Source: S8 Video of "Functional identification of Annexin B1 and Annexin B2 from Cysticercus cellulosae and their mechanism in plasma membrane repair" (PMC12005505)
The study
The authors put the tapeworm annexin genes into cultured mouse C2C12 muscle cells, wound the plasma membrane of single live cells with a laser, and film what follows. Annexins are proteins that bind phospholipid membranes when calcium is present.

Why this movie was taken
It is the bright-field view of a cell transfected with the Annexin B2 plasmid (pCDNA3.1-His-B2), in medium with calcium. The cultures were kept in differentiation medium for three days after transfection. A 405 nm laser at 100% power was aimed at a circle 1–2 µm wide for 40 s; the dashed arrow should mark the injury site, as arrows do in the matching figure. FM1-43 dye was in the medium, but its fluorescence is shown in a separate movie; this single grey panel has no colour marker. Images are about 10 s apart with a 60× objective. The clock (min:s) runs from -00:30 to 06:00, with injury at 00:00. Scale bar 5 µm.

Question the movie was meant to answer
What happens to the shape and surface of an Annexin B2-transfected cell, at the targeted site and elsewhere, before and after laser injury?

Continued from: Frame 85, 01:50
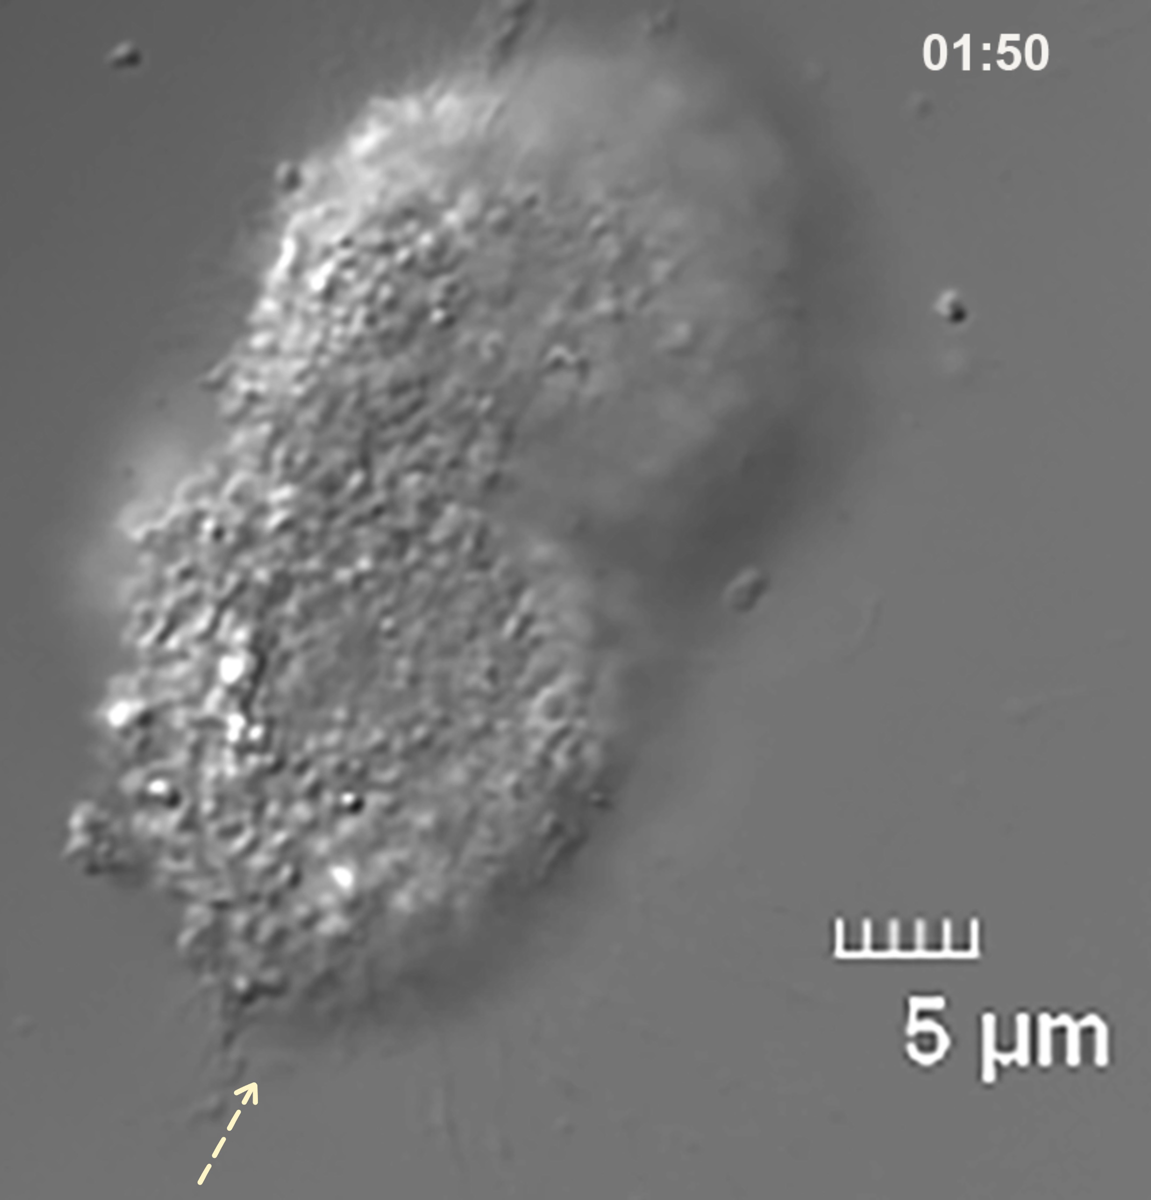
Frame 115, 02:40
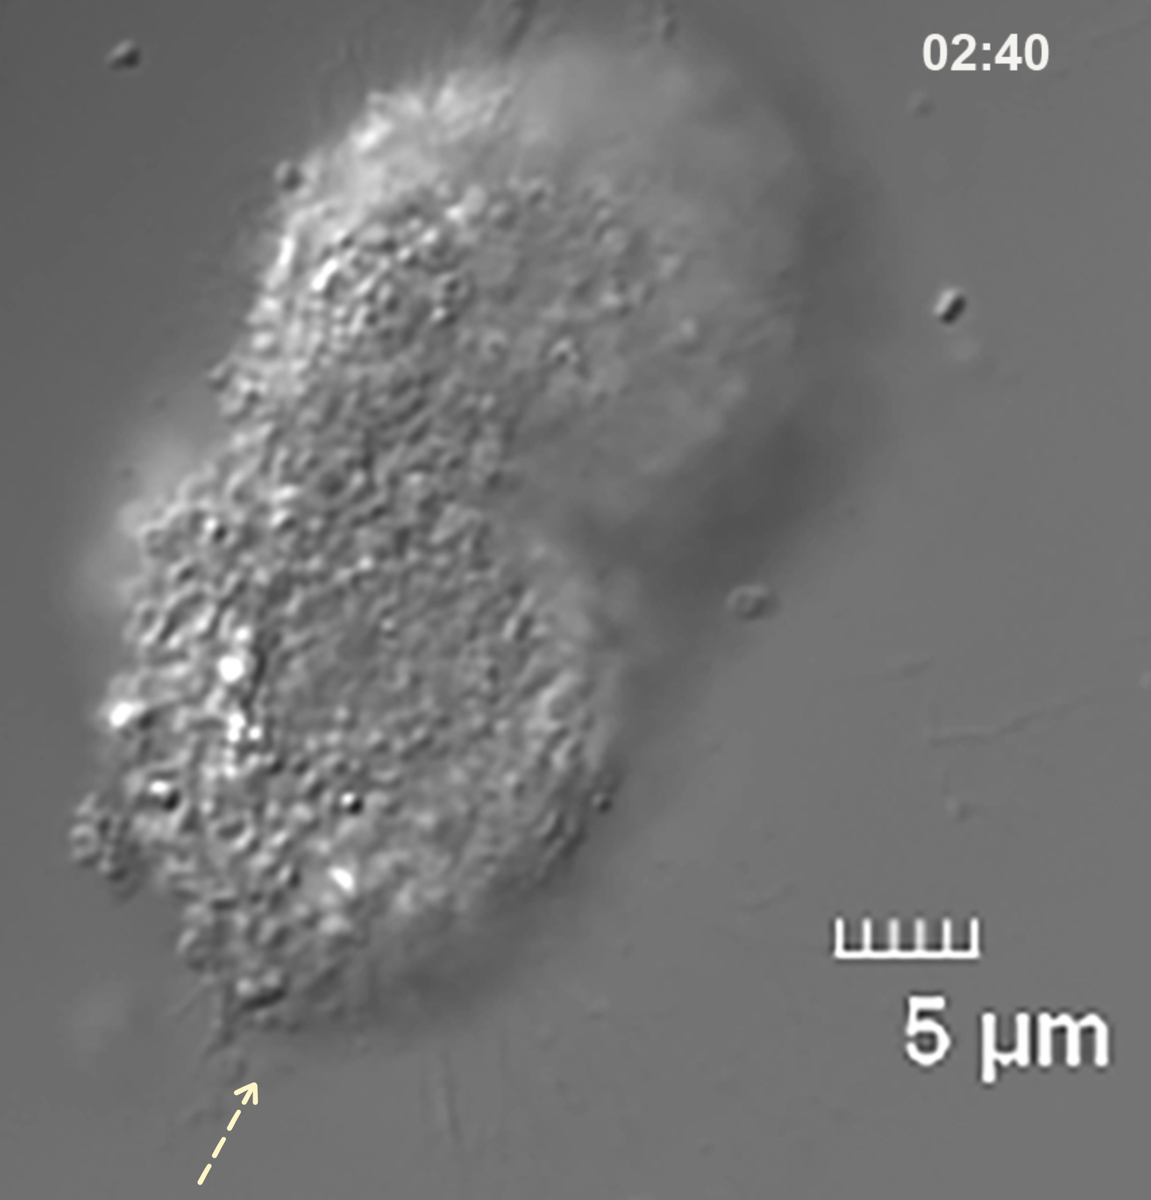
The untargeted lobe keeps swelling through 2:40, while the targeted lobe holds steady. Its soft far margin reaches roughly 0.2–0.4 µm further out, and the granules beneath it, with the bent organelle, move about 0.2–0.3 µm away from the waist. Continued displacement since the injury makes real expansion more likely than focus change. If the lobes share a cytoplasm, ions and water entering at the wound could spread pressure to a region where the cortex yields more easily; if they are two cells, the neighbour must also have been disturbed.

At the arrowed tip, a dark granule becomes a short bar along the margin, the outer strand is fainter, and tiny beads appear just outside the bar by 2:40. Membrane may be folding or compacting there, as it can during repair, though a turning organelle would also do. In the matching dye movie, FM1-43 has begun to collect on a body at this spot, so it is at least partly membrane. That does not show resealing or an Annexin B2 cap. The attached cluster rearranges without growing, still arguing against extrusion.

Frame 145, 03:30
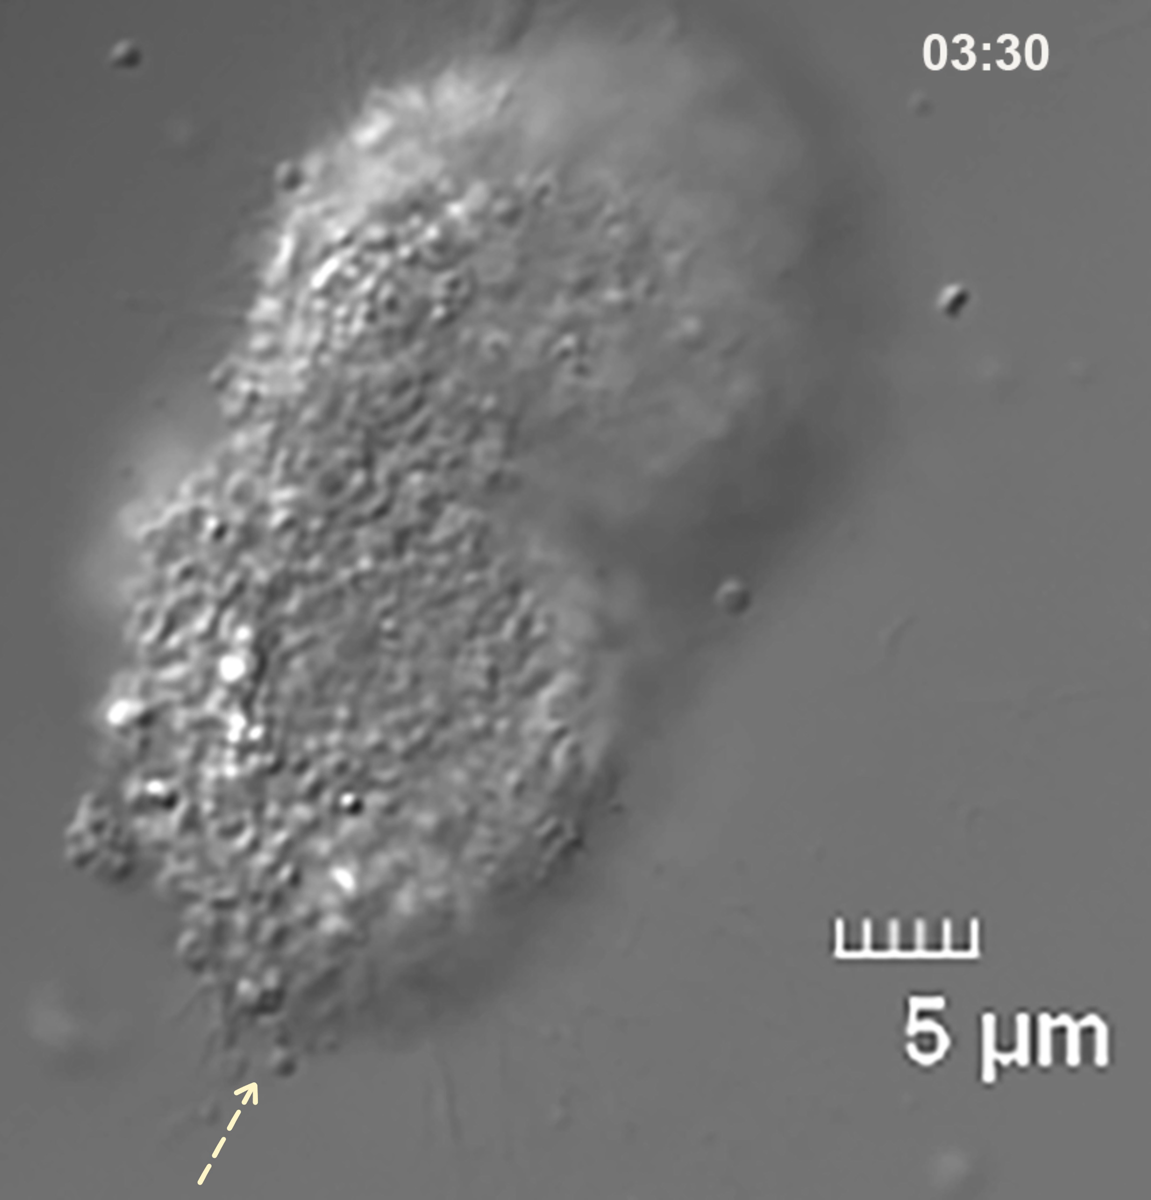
The wounded cell begins to extend a thin process from its arrowed tip. Short extensions push out below the tip granules, reaching about 1.5 µm at 3:00, and a small dark end leads the way: it lies about 2 µm out at 3:20 and by 3:30 is a round body under a micrometre wide, 2.3 µm out, with a faint stalk behind it. Because the extension comes before the body and points to it, outgrowth fits better than debris drifting in and catching. It may be a filopodium or a membrane filament; in laser-wounded human muscle cells, tangled extensions of the cell membrane form at the wound, with vesicles gathered at their base (PMC7409186). A pressure-driven bleb would be broader.

The dark bar inside the tip is again a cluster of rounded granules. In the matching dye movie FM1-43 label keeps rising on this cluster, so membrane-rich bodies are probably gathered at the wound, whatever their exact shape.

The unwounded lobe's soft margin and granules still creep outward, by 0.1–0.2 µm, so swelling continues but more slowly. The targeted lobe, waist and pre-existing bulge are steady.

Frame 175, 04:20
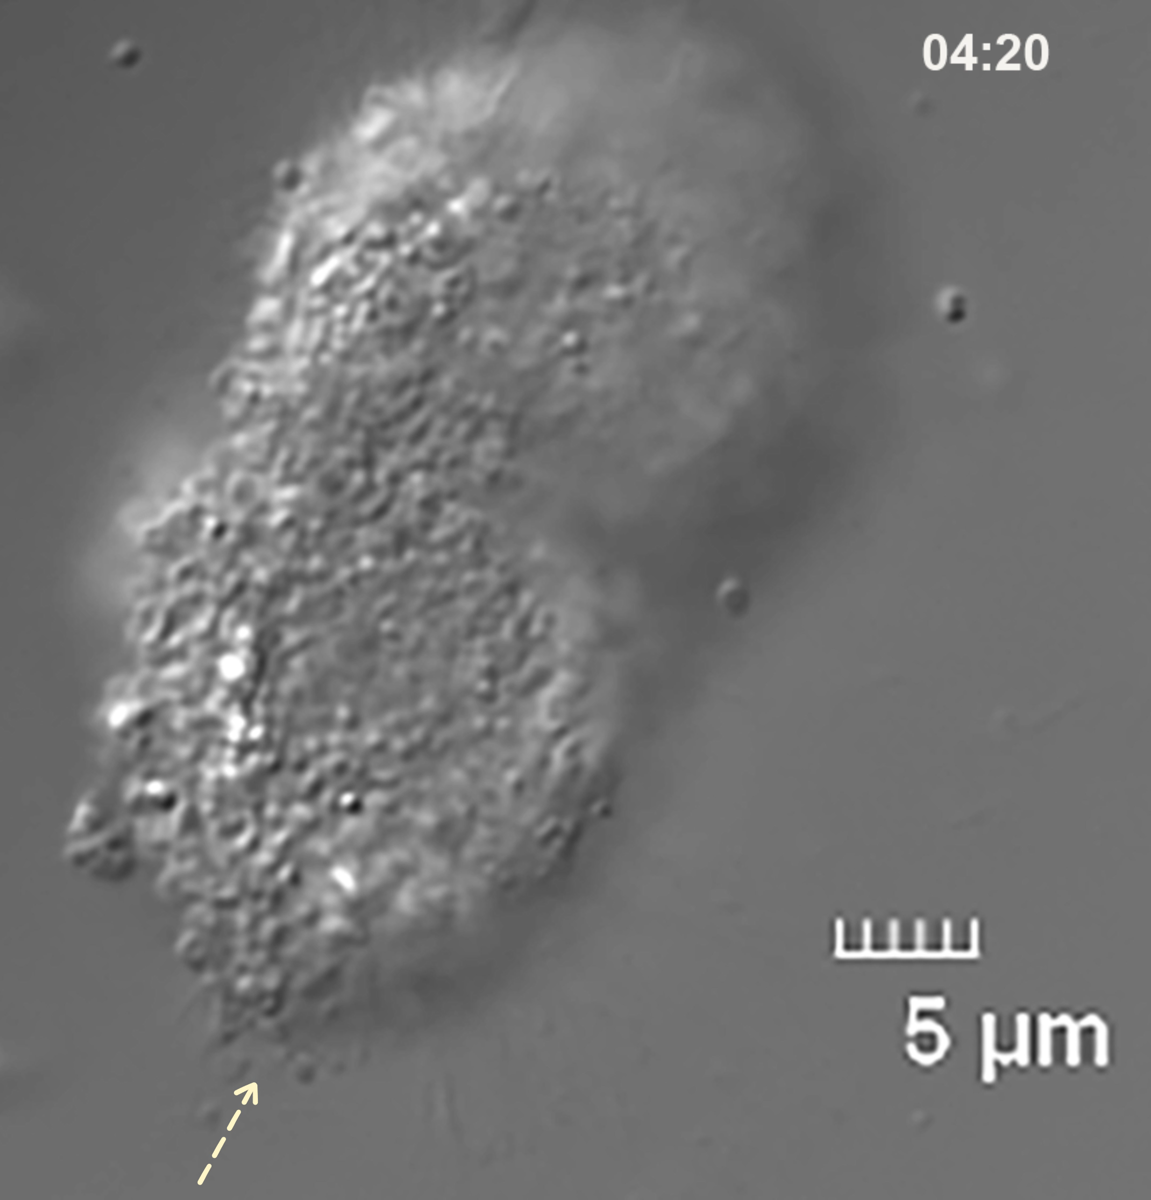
The thin process at the wounded tip keeps extending through 4:20 while swinging among the fibres. Its round end swings sideways by 3:40, wavers, and ends about 2.8 µm from the tip granules, half a micrometre further than at 3:30, without enlarging. A pressure-driven bleb would be expected to swell from a fixed, broad base. Slow lengthening with sideways swinging better fits a flexible filament, such as a filopodium or membrane tether, though its stalk is hard to follow in most of these frames and a tethered particle remains possible.

Just inside the tip, the granule pair becomes less distinct while its neighbours stay put, probably through small organelle movements or focus. The attached cluster rearranges again, showing a bar-like element from about 4:00, but gains little size, so continuing extrusion remains unlikely.

The targeted lobe keeps its outline, but the untargeted lobe's soft margin moves out by a further 0.1–0.3 µm and its granules by about 0.15 µm. Steady size at the wound fits sealing or a small, compensated leak; the other lobe's continuing expansion means that volume is not fully controlled.

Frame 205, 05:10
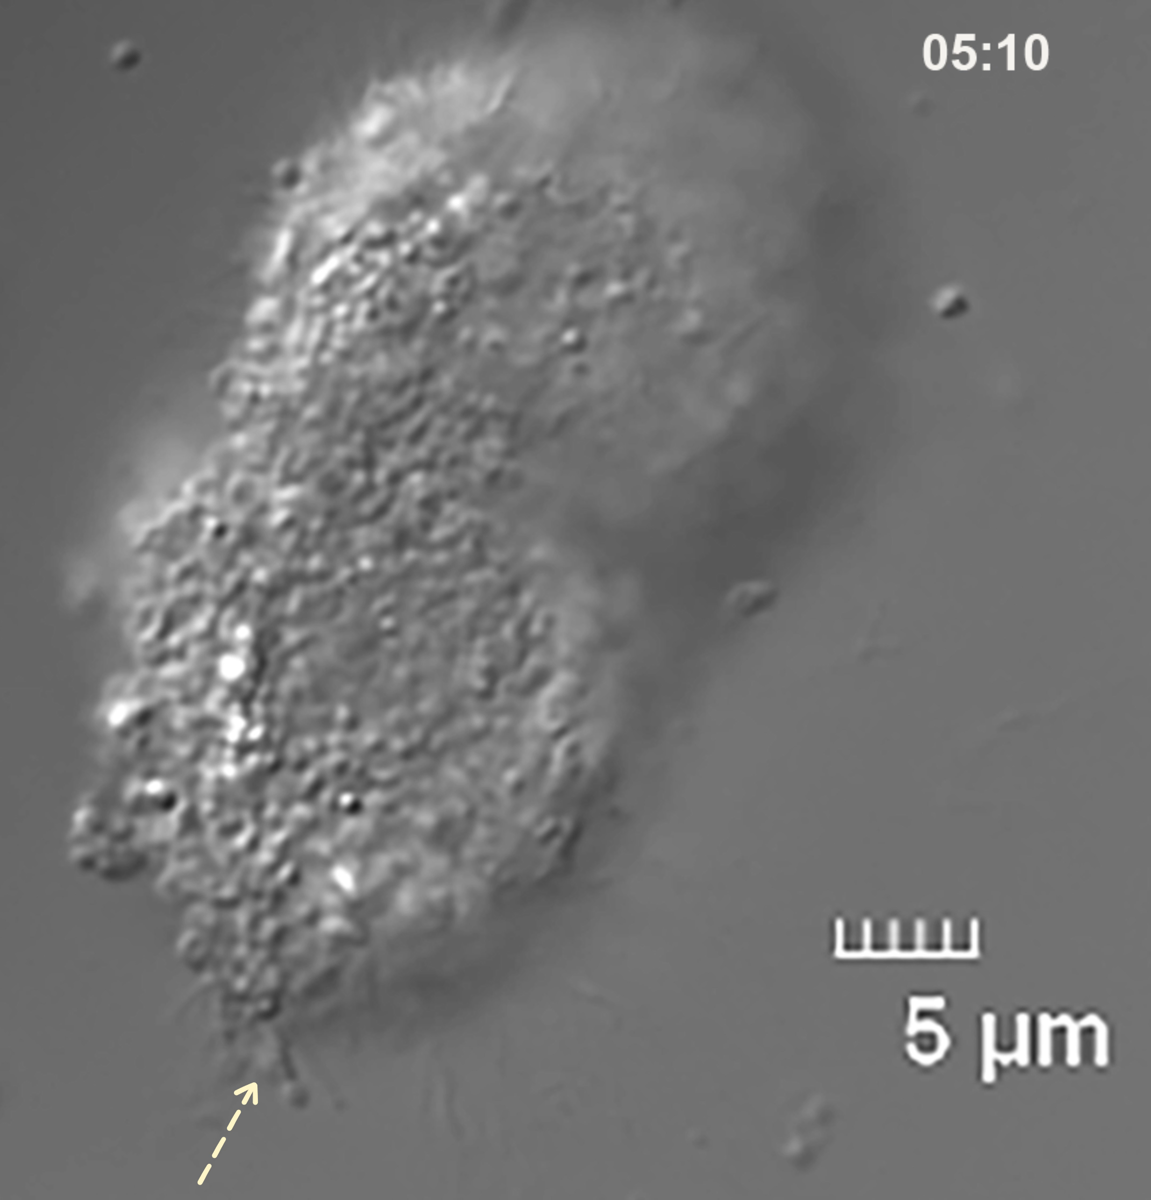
The wounded cell now shows a thin strand joining its arrowed tip to the small body beyond it, whose end lies about 3.5 µm from the tip granules. The strand shows at 4:40, is hard to follow at 4:50 and 5:00, and returns at 5:10 as nearby fibres sharpen, so it probably swings in and out of focus. Its end has nevertheless moved out by about 0.7 µm since 4:20, continuing the earlier lengthening. This supports a flexible, growing process and explains the end's wavering. It could be a filopodium with a swollen end, or a membrane filament or tether drawn from the wound. A broad pressure-driven bleb is still unlikely, and the strand does not identify a repair step.

Beside the pre-existing bulge, a blurred knob appears only at 5:10. A particle drifting in is the likeliest source, but a small bleb is possible; persistence would help distinguish them.

The targeted lobe and waist hold their outlines five minutes after injury. The untargeted lobe is still creeping outward, but by only about 0.1 µm at its margin and among its granules, so its net water gain has slowed, sealed or not.

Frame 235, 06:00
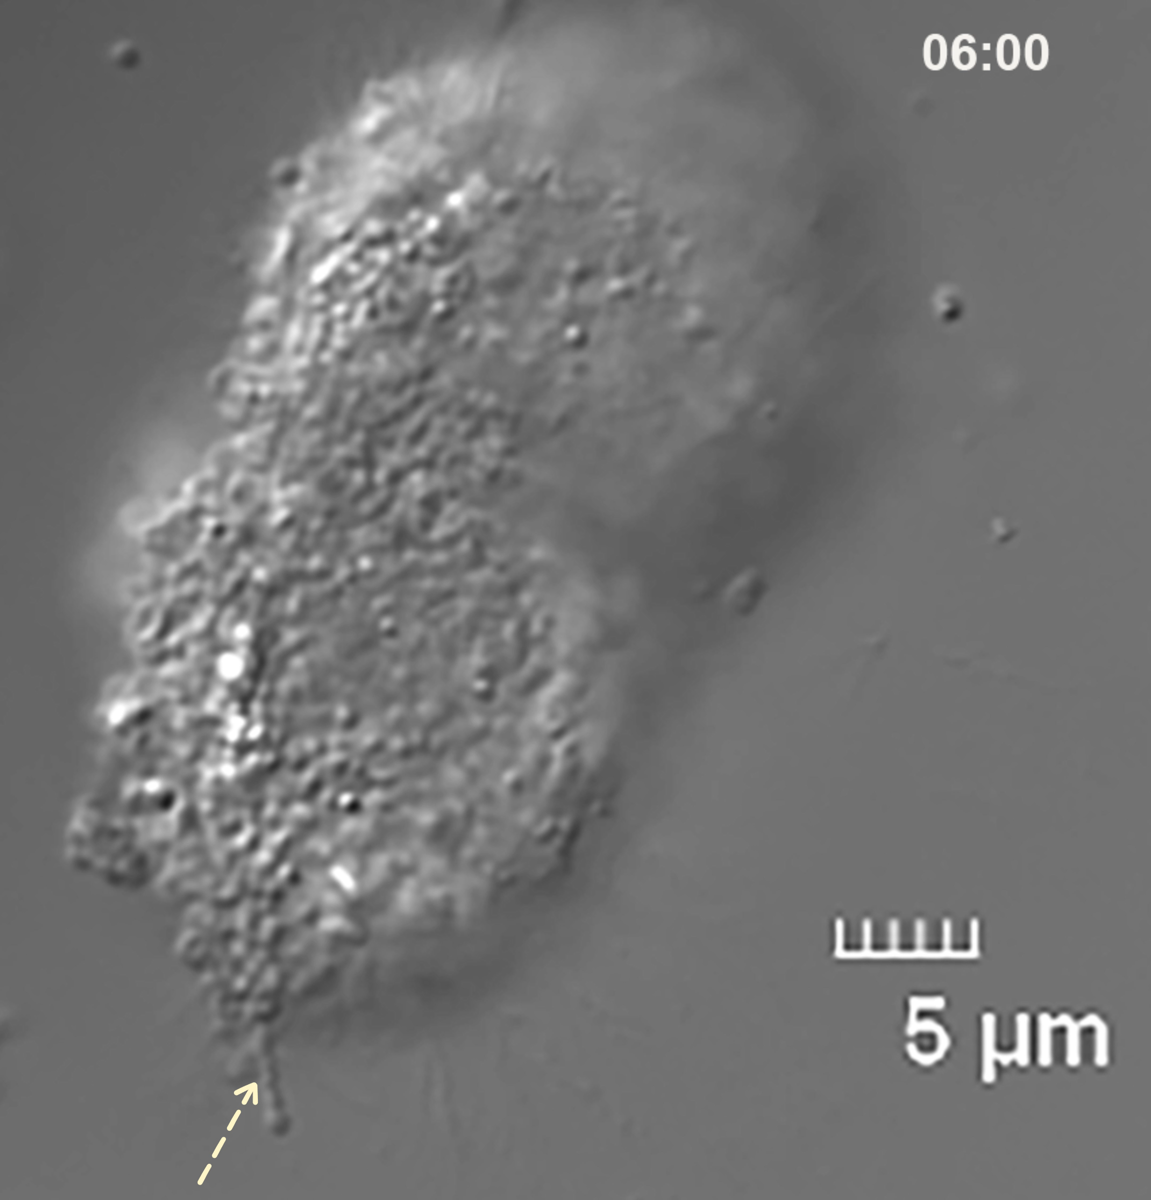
The wounded cell ends the six-minute record with a flexible process still growing from its arrowed tip. It reaches further at 5:20, bends sideways by 5:30 with a second, shorter piece beside it, and straightens by 6:00, when its beaded end lies about 4.3 µm from the tip granules, nearly a micrometre further than at 5:10. From its first emergence it has lengthened at roughly 1 µm per minute, so growth or drawing-out is more likely than tilting alone. A filopodium fits, as does a membrane filament from the wound; without a mock-irradiated cell, nothing shows that the wound made it.

The knob beside the pre-existing bulge fades by 5:30 and does not return, so it was probably a passing particle rather than a lasting bleb. The attached cluster still rearranges without clear growth.

The targeted lobe keeps its size. The untargeted lobe adds only 0.1–0.2 µm, but its soft cap now lies 2–3 µm beyond its starting position and its granules about 1.6 µm.

Overall, the cell swells without collapse or broad blebbing. That is compatible with either resealing or a slow leak, and several cells with and without Annexin B2 would be needed to credit the protein.

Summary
Laser damage to a plasma membrane lets calcium, other ions and water enter. In other cells, calcium recruits annexins to the exposed phospholipid while cortical actin, vesicle fusion and shedding help close the hole. This two-lobed body stayed quiet from -00:30 to -00:10. At 00:00 the arrowed tip lost its sharp margin and put out a beaded strand, without a rounded bleb, and both lobes stepped outward.

The targeted lobe gained roughly 0.5–1 µm on its waist-facing side, mostly by 00:20, then held steady. The untargeted lobe kept expanding: its soft margin advanced 2–3 µm by 06:00, most of it by 04:20, and its granules were carried about 1.6 µm outward while the waist stayed put. Sharp granules moving with the margin make real expansion likely, though focus probably adds to the first step. From 02:40 a thin process grew from the tip, at about 1 µm per minute, to about 4.3 µm at 06:00. The cell never burst, collapsed or blebbed broadly.

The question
The movie answers this largely for shape. At the target, the tip is smooth-edged at -00:30, has a beaded strand by 00:20, a compact granule from 00:40, and a growing bulb-ended process from 02:40; no large bleb or obvious outflow appears. Elsewhere, the targeted lobe swells briefly, the untargeted lobe swells throughout, and a lumpy cluster, probably caught debris, stays attached after 00:30. The soft bulge beside the waist predates injury and, after a step at 00:00, barely changes.

Companion movies help. The paper's ordinary cell with calcium raised several large round blebs away from its wound; this cell did not, but one cell of each kind proves little. In the matching dye movie, FM1-43 dims across the field at injury, probably from bleaching. It then builds up from about 01:30 in the targeted lobe and is still rising at 06:00. In human myotubes that reseal, dye entry levels off after 70–90 s (PMC7409186), so rapid sealing is not supported here, though recovery from bleaching and normal uptake could add to the rise. Calcium entry and Annexin B2's contribution are not shown.

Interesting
1. The untargeted lobe enlarges most, yet in the dye movie FM1-43 stops at the waist and stays undetectable in that lobe. Two apposed cells fit this better than one, though dye caught on nearer membranes could also stop short. If they are two, the neighbour may swell through ions passing between them, stray laser damage or active spreading. I am fairly confident of expansion, much less of its cause. A diffusible cytoplasmic dye, three-dimensional imaging and mock irradiation would separate these.

2. Granules gather at the tip from 00:40, and FM1-43 label appears on them from about 01:10 and strengthens. Membrane-rich bodies, perhaps lysosomes or folded plasma membrane, may be patching the wound; dye simply reaching organelles nearest the hole would look similar. Organelle markers with a calcium sensor, with and without external calcium, would help.

3. The process grows from just outside these granules. Laser-wounded human muscle cells form membrane filaments over vesicles at the wound (PMC7409186), so this may be a repair structure, or an ordinary filopodium. The lengthening is clear; its link to injury is not. Membrane and actin labels, tagged Annexin B2 and mock irradiation would test it.

